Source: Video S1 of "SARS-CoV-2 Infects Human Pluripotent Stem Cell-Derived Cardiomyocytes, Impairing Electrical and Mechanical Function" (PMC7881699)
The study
The authors expose human pluripotent stem cell-derived heart muscle cells to SARS-CoV-2 and examine infection, gene expression, electrical activity and contraction.

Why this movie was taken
It is the pre-infection reference for the contraction tests. Heart muscle cells from the WTC11c human iPSC line are mixed with HS27a stromal cells in fibrin to form a 3D tissue suspended between two posts, one rigid and one flexible. A magnet sits inside the flexible post; a sensor under the dish records post movement to give twitch force. The view appears to be transmitted light, with no fluorescent marker described. One panel; the dark square is not labelled, but may be the magnet or post end. The mouse pointer is a screen-recording artefact. Time interval and scale are not given.

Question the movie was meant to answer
What movement, if any, is visible in this preparation before virus is added, and is there a pattern to it?

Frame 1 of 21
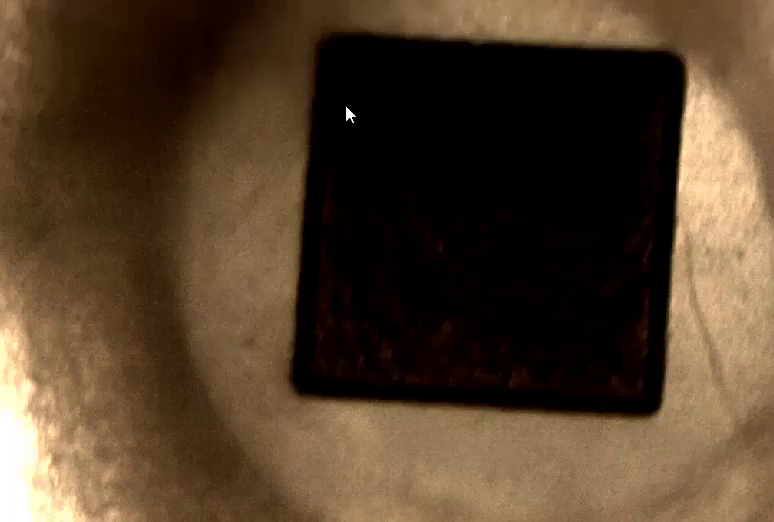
The engineered heart tissue works as a miniature muscle strip: cardiomyocytes made from WTC11c iPSCs, mixed with HS27a stromal cells in fibrin, pull together between a rigid and a flexible post. In such tissues generally, an action potential spreads from cell to cell through gap junctions, calcium enters and triggers further release from the sarcoplasmic reticulum, and calcium binding to troponin lets myosin pull on actin. The stromal cells help compact and remodel the fibrin, so that sarcomere shortening is passed along the strip to the posts. Each twitch should bend the flexible post, and its elastic recoil, with calcium removal, should restore the tissue's length. Post displacement therefore reports force summed over many cells, before virus can injure them or disturb their coupling.

Here the tissue's mechanical state has to be read from the post: the opaque square is probably its embedded magnet, and the paler rounded area around it probably the post end. The broad dark band curving alongside may be tissue wrapped around the post, or just the post's out-of-focus edge; no individual cells or striations are resolved. The post is probably caught mid-stroke, because two opposite edges of the magnet are smeared along one axis while at least one side edge is crisp. The tissue is then unlikely to be quiescent, but one frame cannot tell whether it is contracting or relaxing, so this magnet position is only a reference for later displacement.

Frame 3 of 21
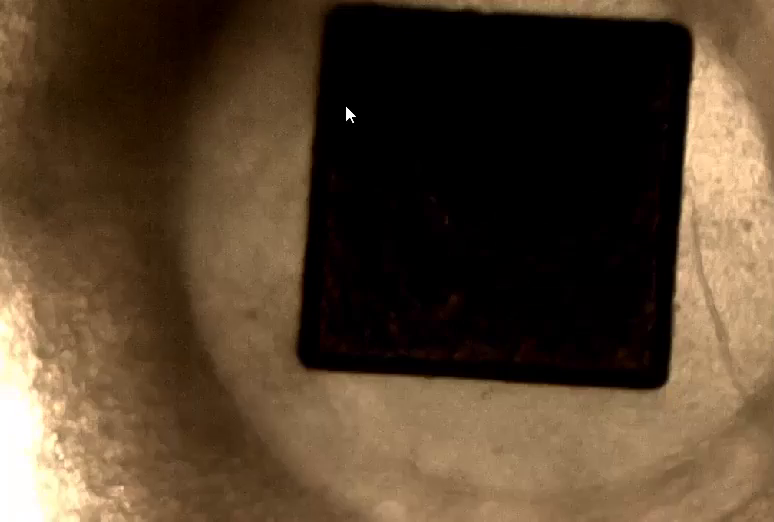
The tissue is changing its pull on the flexible post, because the magnet has moved by about 8% of its own width, mostly along one axis, without rotation. A fine line beside it and the lower rim of the pale area shift the same way, so the post end moves as one piece. The granular material beyond the dark band travels with it but by slightly less, as attached tissue could and a dish sliding as a whole would not. This fits many cardiomyocytes summing their force: if coupled cells release calcium nearly together, cross-bridge cycling shortens the whole strip and bends the post, and when they let go together the post springs back.

The direction does not yet tell us whether this is shortening or recoil, since the rigid post is out of view. The magnet's edges and the texture near the post are crisper than in frame 1, where the edges were smeared along the axis of travel, so the post has probably slowed rather than changed height: frame 1 was mid-stroke and this position lies nearer a pause. Two positions cannot show rhythm.

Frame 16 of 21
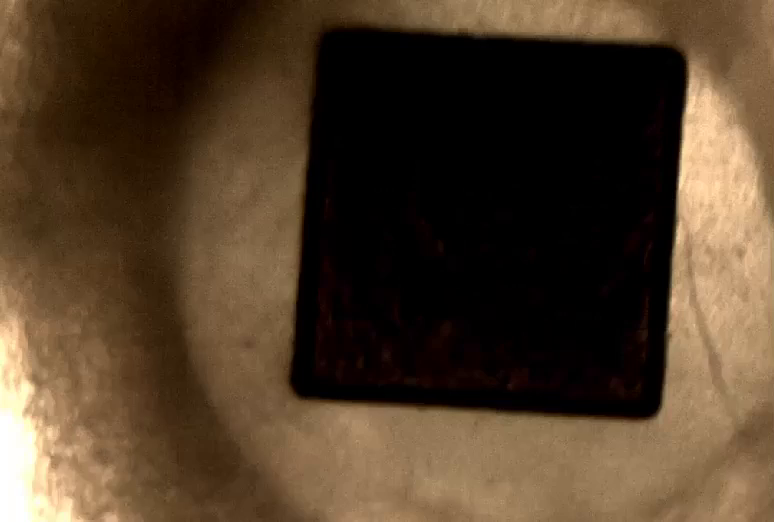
The tissue has paused for most of this interval and then made a fast stroke, a pattern that fits rest followed by a twitch. From frame 3 the post crept less than 2% of the magnet's width further the same way, slowing until about frame 9, and held there through frame 12. It edged back slightly by frame 13. The large reversal falls between frames 15 and 16, which leaves the magnet about 8% of its width from its frame 3 position and about 10% from the end of the pause, along nearly the same line.

A decelerating approach to a long hold is what late relaxation looks like: SERCA and sodium–calcium exchange would lower calcium, cross-bridges would release, and the bent post would re-lengthen the strip. The held position is therefore probably diastole, the small shift at frame 13 the start of activation, and the fast stroke contraction, as coupled cells release calcium nearly together. A strongly asymmetric beat with the opposite phase is less likely but possible, because no calcium or voltage is recorded. In frame 16 the magnet's edges are smeared only along the direction of travel, so the stroke is probably still under way. No beat is seen during the pause, although brief motion between distinct images could escape.

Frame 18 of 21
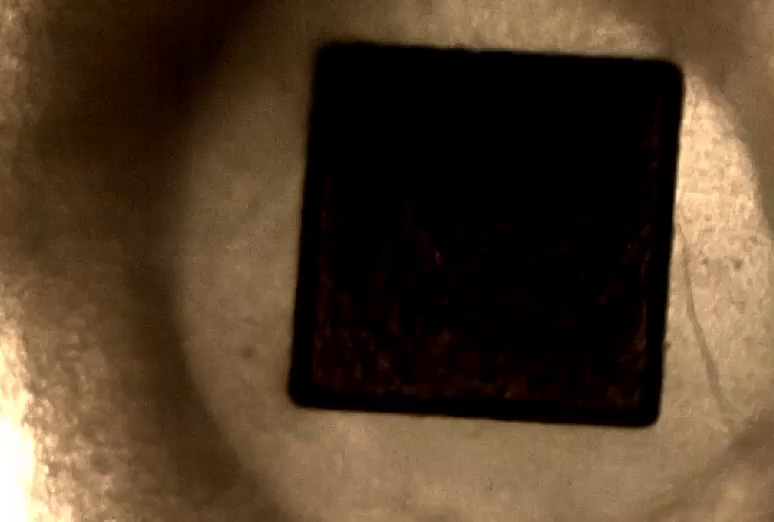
The tissue finishes the stroke that frame 16 caught part-way. The post has moved a further 3% or so of the magnet's width in the same direction, away from the earlier pause, and now lies about 12% of the magnet's width from it, the farthest position reached. The magnet's edges have sharpened across the line of travel, so the post has slowed near a turning point, where the pull of the tissue and the elastic resistance of the post briefly balance.

This is probably peak contraction. Compared with the pause, the granular tissue beside the post is about 2% shorter along the axis of movement: material behind the post has travelled farther than material ahead of it. Shortening of this kind is what cross-bridge cycling would produce, although part of it could come from the post tilting. Such uneven displacement also argues against the whole dish sliding. Most of the stroke was over by frame 16 and only a small part remained, so the force rose steeply and then levelled off, as expected if many coupled cardiomyocytes were activated nearly together. One stroke gives neither beat rate nor regularity.

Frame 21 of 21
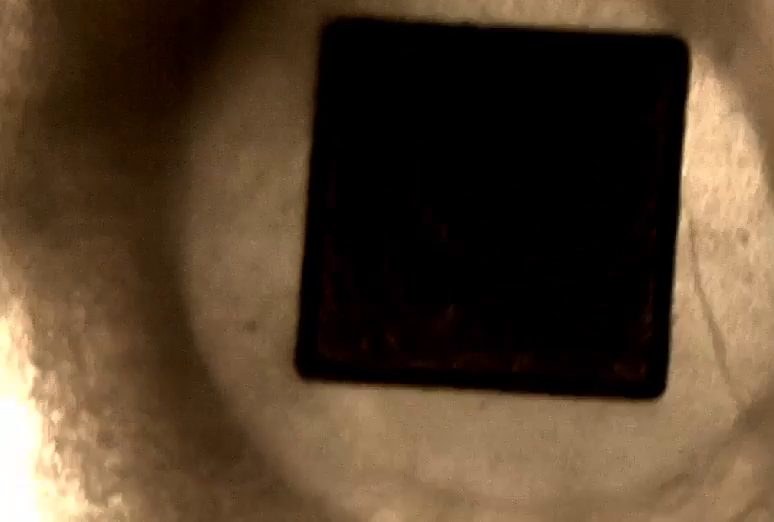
The tissue is probably relaxing. The post stays at its far position through frame 20 and then, in a single step to frame 21, swings back by about 7% of the magnet's width, close to three-fifths of the way to the earlier pause. It retraces nearly the same line without rotation. The fine line and specks in the post end shift with it, and the granular tissue beside it re-lengthens. Calcium removal and cross-bridge release would let the bent post pull the strip out again.

The magnet's edges are smeared again only along the line of travel, so the post is caught moving and has not yet reached rest. In another post-based tissue of human iPSC cardiomyocytes, contraction peaks in about 170 ms and relaxation takes about 240 ms [PMC10828555], but without a clock these strokes cannot be placed on that scale.

Frame 1 probably showed a similar recoil: the post was moving the same way from a position between those of frames 20 and 21. The movie therefore contains roughly one cycle, some 19–20 frames long: recoil, a long pause, a quick pull, a short hold and recoil again. Many cardiomyocytes pulling and releasing together, coupled through gap junctions, would explain it, but no calcium or voltage signal shows the coupling. A single cycle cannot show regularity.

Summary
The engineered heart tissue is a muscle strip that loads a flexible post. Generally, coupled cardiomyocytes release calcium, myosin pulls on actin, and fibrin passes the force to the post; calcium removal and post recoil restore length. Here the presumed magnet reports the summed load.

The movie holds roughly one beat-like cycle. The post is already moving in frame 1, slows by frame 3, creeps less than 2% of the magnet's width further by frame 9, and stays near that end through frame 15. It then swings the other way by frame 16, reaches its far end at frame 18, holds to frame 20, and is about three-fifths of the way back at frame 21. The full stroke is about 12% of the magnet's width. The long pause is probably diastole and the far end peak contraction: the approach to the pause decelerates, and tissue beside the post is about 2% shorter at the far end. Softening in frames 1, 16 and 21 is mainly motion smear along the line of travel. No clock converts frames to seconds.

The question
Yes for movement, partly for pattern. Before virus is added, the post and attached tissue move back and forth along nearly one line without rotation: a long rest, a quick pull, a short hold and a recoil. Steady drift cannot explain the reversal, and the dish sliding as a whole cannot explain why tissue behind the post moves farther than tissue ahead of it. One cycle spans some 19–20 frames, but the 21 frames hold only about ten distinct images and a single full cycle, so regularity is not shown. Neither are beat rate in seconds, force, or whether the beat is spontaneous or paced. The direction of contraction is inferred, since the rigid post is out of view.

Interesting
1. The tissue rests for far longer than it pulls: 13 of 21 frames lie within 2% of the magnet's width of the rest position. A clear pause suggests that calcium falls far enough between beats for the strip to re-lengthen before the next pull. Confidence is moderate, because timing is coarse and only one pause is seen. Calcium imaging with high-speed post tracking would test whether calcium reaches baseline before the next beat.

2. The tissue beside the post shortens by about 2% along the axis of movement during the stroke, while the post end changes less. This suggests active shortening near the post, so the tissue gripping it may itself contribute to the pull, through muscle, stromal cells and matrix together. Confidence is moderate, since tilting of the post could add to it. Views of both posts, fixed beads on the dish and a myosin inhibitor would test this.

3. The paper's other recording, presumably the infected tissue at 144 h, shows the same long rest and brief excursion twice, about 21 frames apart, but the excursion is only about 1% of the magnet's width against 12% here. If the recordings are comparable, the infected tissue still beats but moves its post about a tenth as far. Confidence is high for the difference in motion and low for its cause, as these are two clips without matched uninfected controls at that time. Following the same tissues over time beside mock-infected ones would separate virus from ageing and from differences between tissues.

